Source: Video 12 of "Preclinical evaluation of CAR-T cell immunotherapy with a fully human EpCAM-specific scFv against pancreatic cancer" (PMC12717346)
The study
The authors engineer human T cells with a receptor (CAR) against EpCAM, a surface protein of pancreatic cancer cells, and test them on tumour cells in flat culture, spheroids, patient-derived organoids and mice.

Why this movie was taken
It belongs to a set comparing CAR-T cells with control T cells (no CAR) on 3D spheroids. This one is probably a control. Green is GFP in EpCAM-positive BxPC-3 pancreatic cancer cells, over bright field; T cells carry no fluorescent label. If Video 12, the spheroid also contains EpCAM-negative hTERT-HPNE cells (5:1 BxPC-3 to HPNE), whose red channel is not shown, with 4 T cells per target cell; Videos 3 and 6 use BxPC-3 alone, at 4:1 and 2:1. Single panel, Incucyte imaging every 4 h for 3 days; clock printed. Scale bar 600 µm.

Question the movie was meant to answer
What happens to the green spheroid and the surrounding cells over three days of co-culture?

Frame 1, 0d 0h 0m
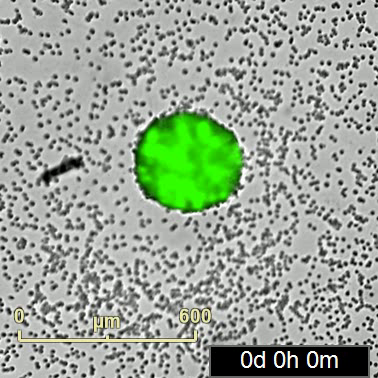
BxPC-3 pancreatic cancer cells have packed into a compact spheroid about 350 µm across, a small stand-in for a solid tumour, and human T cells have been added around it. The cancer cells are epithelial, so adhesion between neighbours, to which EpCAM contributes, probably holds the ball together. Because GFP is made and kept inside intact cells, its signal follows living tumour mass: growth should enlarge it, while killing should let it leak away and fade. A CAR against EpCAM would let T cells bind the tumour surface, become activated and release perforin and granzymes. If these are control T cells, as seems likely, they lack that receptor, and the movie asks what the tumour does beside T cells that have no engineered way to recognise it.

At this moment the two populations are still largely separate. The spheroid has an unbroken edge and strong GFP throughout, so its cells appear viable. Dimmer patches are probably uneven expression or depth: the companion mixed-spheroid control starts larger, at about 415 µm, so this ball is more likely BxPC-3 alone than a mixture with HPNE cells. The T cells in view are small, round and mostly single or in short chains, with no large clusters of the kind activated, dividing T cells form. A few touch the spheroid's rim, but without obvious accumulation. Many T cells may still be suspended above or out at the sides of the well, and this first image is blurred, so neither their number nor the tumour's exact size can be read closely.

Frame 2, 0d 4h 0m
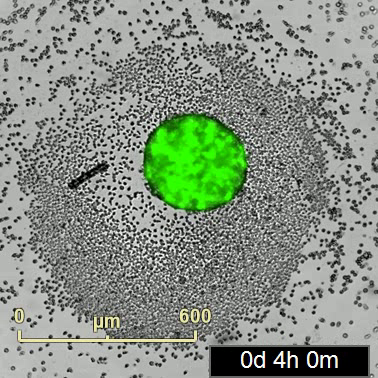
The T cells have gathered into a dense carpet more than 1 mm across around the tumour, most likely because they are still sinking and rolling down a curved well floor. Division cannot account for so many more cells in four hours, since even activated human T cells usually need most of a day per cycle. Attraction to the tumour is also a poor fit: the carpet is centred to one side of the spheroid, and T cells are sparsest along part of its rim.

Some T cells near the tumour now look elongated or irregular, perhaps because they have begun crawling, which T cells can do without recognising antigen. The BxPC-3 spheroid remains intact and strongly GFP-positive. It appears about 2% narrower, at roughly 345 µm, but the first image was out of focus and blur widens an edge, so real compaction cannot be claimed. Nothing yet indicates killing, though four hours would be early even for CAR-T cells to erode a spheroid visibly.

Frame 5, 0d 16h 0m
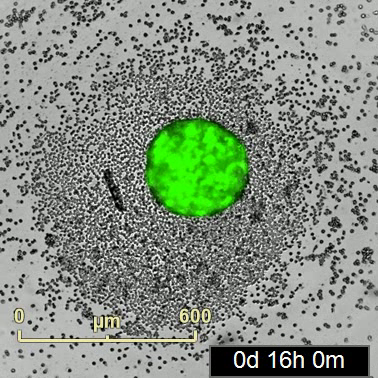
The T cells have spread into the sparse zone beside the tumour and now border most of its rim, while the carpet's outer edge has drawn inward and become looser. Continued settling toward the well's low point, combined with random crawling, probably explains both changes. A drifting debris fragment also moves toward the centre, so passive transport contributes. Attraction to the tumour is possible, but the T cells do not pile up on its surface.

Small, dark T-cell clumps have appeared by 16 hours, several of them well away from the spheroid. Activated mouse T cells stick to one another through LFA-1 and ICAM-1 [PMC6143661], and if these cells do the same, clumps do not by themselves show that the T cells have recognised the tumour.

The BxPC-3 spheroid remains intact and strongly GFP-positive, and has edged up from about 344 to 348 µm across since the T cells formed their carpet, the first hint of growth. In the two companion BxPC-3 movies with tumour killing, GFP is already dimming at 16 hours, so its slight brightening here fits T cells without the CAR, although the saturated display could hide modest losses.

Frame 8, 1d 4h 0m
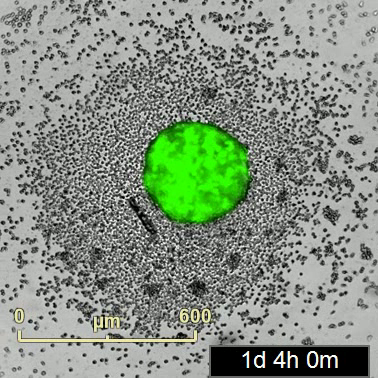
The BxPC-3 spheroid is expanding after more than a day beside the T cells. Its projected area has increased in every image since 16 hours, by about 7% in all, as the diameter rose from roughly 348 to 360 µm. That steady gain fits proliferation, although slight flattening or loosening could contribute because depth is unseen. Its outline has acquired straighter stretches and blunt corners, probably from uneven growth or rearrangement of cohesive cells. The rim is unbroken, no fragments are shed and GFP remains strong, so there is still no visible killing.

The T cells keep sorting into clumps. Some within the carpet are now darker and more distinct, while one beside the tumour at 16 hours has gone and another has appeared beyond the rim. This turnover suggests weak, reversible adhesion among crawling cells. Clumps away from the tumour also form in companion movies where tumours are killed, so they cannot identify the T cells; the more telling sign is that no dark T-cell layer is building on the tumour surface. The carpet's edge has also become more ragged, consistent with random crawling now blurring the settled pattern.

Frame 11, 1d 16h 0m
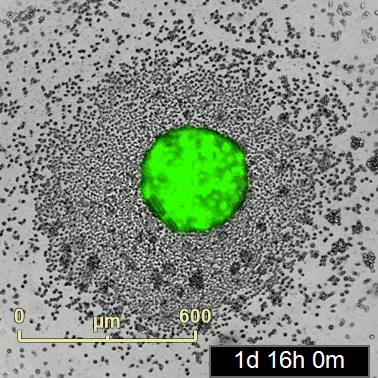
The BxPC-3 spheroid is withstanding the T cells and is still gaining mass, if more slowly. It has become rounder, growing about 10-15 µm along its shorter axis while its longer axis stays near 370 µm, and its projected area has risen about 4% in 12 hours. That favours slow proliferation, although flattening remains possible because its depth is unseen. Small, rounded GFP-bright spots stand out more clearly along one side, perhaps individual cells rounding up or coming into focus, too ambiguous to call division or death. The rim sheds no fragments and GFP stays strong, so the T cells still show no visible killing.

A debris fibre has drifted into the spheroid and now lies across its edge, so the dark streaks there are not a wound.

Outside the carpet, T cells have drawn into tighter, more compact clumps, and several beneath and beside the tumour have persisted for 12 hours. My suggestion of weak, reversible adhesion therefore fits only some clumps. The T cells still do not concentrate on the tumour, which continues to fit cells lacking the CAR.

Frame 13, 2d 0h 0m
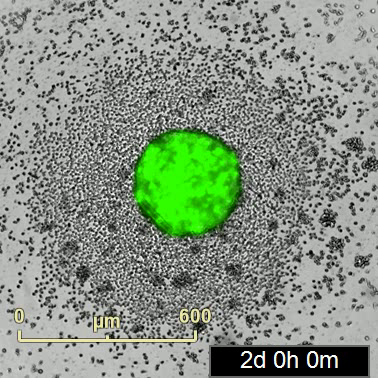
The BxPC-3 spheroid stays intact beside the T cells and keeps growing, but slowly: its projected area gains only about 1% in eight hours, at a diameter near 370 µm, compared with 7% during the 12 hours to 1d 4h. Division could be slowing or increasingly balanced by ordinary cell loss, or growth could be in the unseen depth. The rounded GFP-bright spots have become less distinct without visible shedding or gaps, making a focus change or cell rearrangement more likely than spreading death. GFP remains strong and the rim unbroken, so two days of contact have produced no visible killing.

T-cell clumps are coarsening instead. Two neighbours below the tumour have given way to one larger clump, most likely by merging, and another well off to its side has enlarged. Adhesion and capture of crawling cells probably drive this; division may contribute, but cannot be resolved. The clumps still do not concentrate on the tumour. Spheroid and distant clumps shifted largely together, so most of that displacement is not migration.

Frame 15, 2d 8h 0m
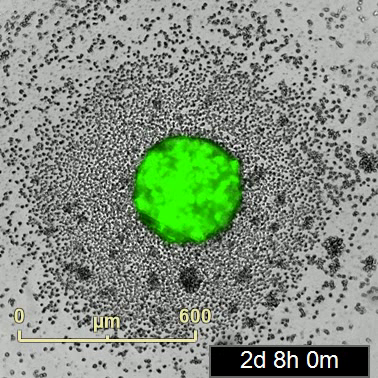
The BxPC-3 tumour is still gaining a little beside the T cells, with no visible erosion: its projected area rises about 2% in eight hours, to roughly 374 µm across, with strong GFP and a continuous rim. A blunt, GFP-bright bulge appears on the side facing the distant T-cell clumps and persists, probably a few cells pushed outward by division or rearrangement; no fragments detach there. The spheroid also slides roughly 10 µm relative to the T cells around it, probably passively, suggesting it is only loosely held to the floor.

T cells continue to coarsen their clumps. The large one below the tumour becomes darker and more compact, while fainter neighbours disperse. Far to the side, two adjacent clumps give way to one, most likely by merging. Adhesion and crawling remain sufficient explanations.

One loose T-cell group now lies close to the tumour's rim, having apparently shifted there. More broadly, the dark, unlabelled fringe outside the GFP-positive edge has thickened slightly, from about 10 to 15 µm. T cells starting to stick along the rim could explain it, but so could a tumour edge that is dimmer or lies at another depth, so this is only a weak hint of interaction.

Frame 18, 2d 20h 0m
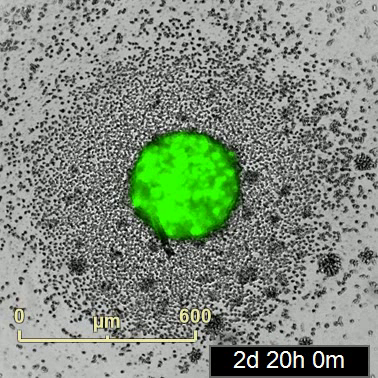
The BxPC-3 spheroid is keeping its mass through nearly three days beside the T cells, but growth has almost stopped and its edge is changing. The bulge is still GFP-bright four hours into this interval. By 2d 16h the same spot has lost about half its GFP, and a dim nub remains there beside dark cells, with no fragment cast off. T cells may be covering or killing those few cells, or the cells may have died or turned out of focus; one small site cannot decide. Elsewhere the outline is continuous, at about 376 µm across. The debris fibre accounts for the dark streak at one edge.

Away from the fibre, the dark unlabelled fringe around the tumour continues to thicken slightly, to about 17 µm. T cells gathering loosely at the surface are the simplest explanation, but unlabelled cells cannot be told apart from tumour cells that have lost GFP. The T-cell group near the rim remains small and compact without spreading over the tumour, so any engagement is limited.

The large clump below the tumour disappears within four hours, probably dispersing or being carried away, so my coarsening account was too one-directional. Far to the side, a large clump and its small neighbour instead give way to one rounder clump, consistent with merging. T-cell adhesion therefore still appears partly reversible.

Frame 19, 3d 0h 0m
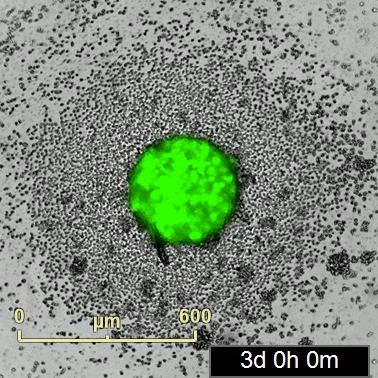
The BxPC-3 spheroid ends three days of co-culture largely intact: it is about 377 µm across, with a continuous outline, strong GFP and no shed fragments. Its pattern of GFP-bright and dim patches has moved along almost unchanged as the whole ball slides about 12 µm relative to its surroundings, so its cells have largely kept their neighbours and the move is probably passive. Since 4 hours its projected area has gained about 20%, mostly before 1d 16h, and it has now levelled off. Saturated GFP could still hide scattered deaths.

A dark, unlabelled fringe now surrounds most of the GFP-positive edge, about 20 µm wide away from the debris fibre, roughly twice its width at two days. T cells are probably collecting at the tumour surface, although outer tumour cells that have lost GFP could contribute. Control T cells might do this by non-specific adhesion or, if their donor's HLA differs, by recognising the tumour through their own receptors.

T-cell clumps remain dynamic. Far to the side, the largest closes roughly 30 µm of the gap to its neighbour, with loose cells between them, while another becomes flatter and more irregular, supporting partly reversible adhesion.

In two companion BxPC-3 movies with killing, almost all tumour GFP is gone by three days and the ball is left dark. This tumour's survival therefore fits T cells lacking the CAR, although its darkened edge shows that contact is not wholly inert or at least not unchanging.

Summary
BxPC-3 cells form a cohesive ball whose retained GFP reports intact tumour mass, while unlabelled T cells settle, crawl and stick to one another around it. At 0 h the T cells in view are scattered. By 4 h they form a carpet more than 1 mm across, most likely by sinking and rolling down a curved floor, and by 16 h they border most of the tumour. The spheroid grows from about 344 µm across at 4 h to 348 µm at 16 h, 368 µm at 1d 16h and 377 µm at 3d, becoming rounder; projected area gains about 20% and levels off on the last day. The slightly larger size at 0 h cannot be trusted because that image is blurred. The outline stays continuous and GFP strong. A GFP-bright bulge present at 2d 8h loses about half its signal by 2d 16h without shedding fragments, and over the last day a dark, unlabelled fringe at the tumour edge roughly doubles in width. T-cell clumps appear by 16 h, mostly away from the tumour, then merge, tighten and sometimes vanish.

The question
The spheroid survives three days of T-cell contact as an intact, larger, rounder, strongly GFP-positive ball, while the surrounding T cells form a carpet and clump mostly with one another. Compare 4 h with 1d 16h for growth, and 2d with 3d for the plateau and darkening edge. In two companion BxPC-3 movies where the tumour is killed, GFP dims from about 16 h, the ball becomes dark, and almost no GFP remains at 3d; another surviving spheroid, beside fewer T cells, grows about 15% from 4 h. This movie therefore behaves as a control. Its T-cell density and its smaller size than the companion mixed-spheroid control (about 415 µm) make BxPC-3 alone at 4:1 (Video 3) more likely than Video 12. Saturated GFP could hide scattered deaths, and unlabelled T cells inside the ball would be invisible.

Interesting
1. The tumour grows slowly and then stalls. Slow growth may be normal: untreated BxPC-3 spheroids elsewhere gained only 21% in viability from day 3 to day 7 [PMC13398349]. Crowding, poor nutrient supply, balanced cell loss or T-cell cytokines such as IFN-γ could also restrain division, or depth could conceal growth. I am confident of the growth and its slowing, but unsure why. Spheroids without T cells, EdU and cleaved-caspase-3 staining, and 3D imaging would separate these.

2. The edge darkens late, and the bulge dims beside dark cells. The companion control with fewer T cells shows no comparable thickening. Control T cells may be sticking non-specifically, or recognising foreign HLA through their own receptors; lost GFP in outer tumour cells is another possibility. Confidence is moderate for the change and low for its cause. Labelled T cells, a death dye, HLA typing and HLA class I blockade would test it.

3. T-cell clumps form away from the tumour and turn over; the large one below it disappears within four hours after 2d 8h. LFA-1 and ICAM-1 hold activated mouse T cells in such clusters [PMC6143661] and may act here. Similar clumps in the killing movies mean clumping alone does not distinguish CAR-T cells from controls. Faster imaging and LFA-1 blockade would separate dispersal from transport.

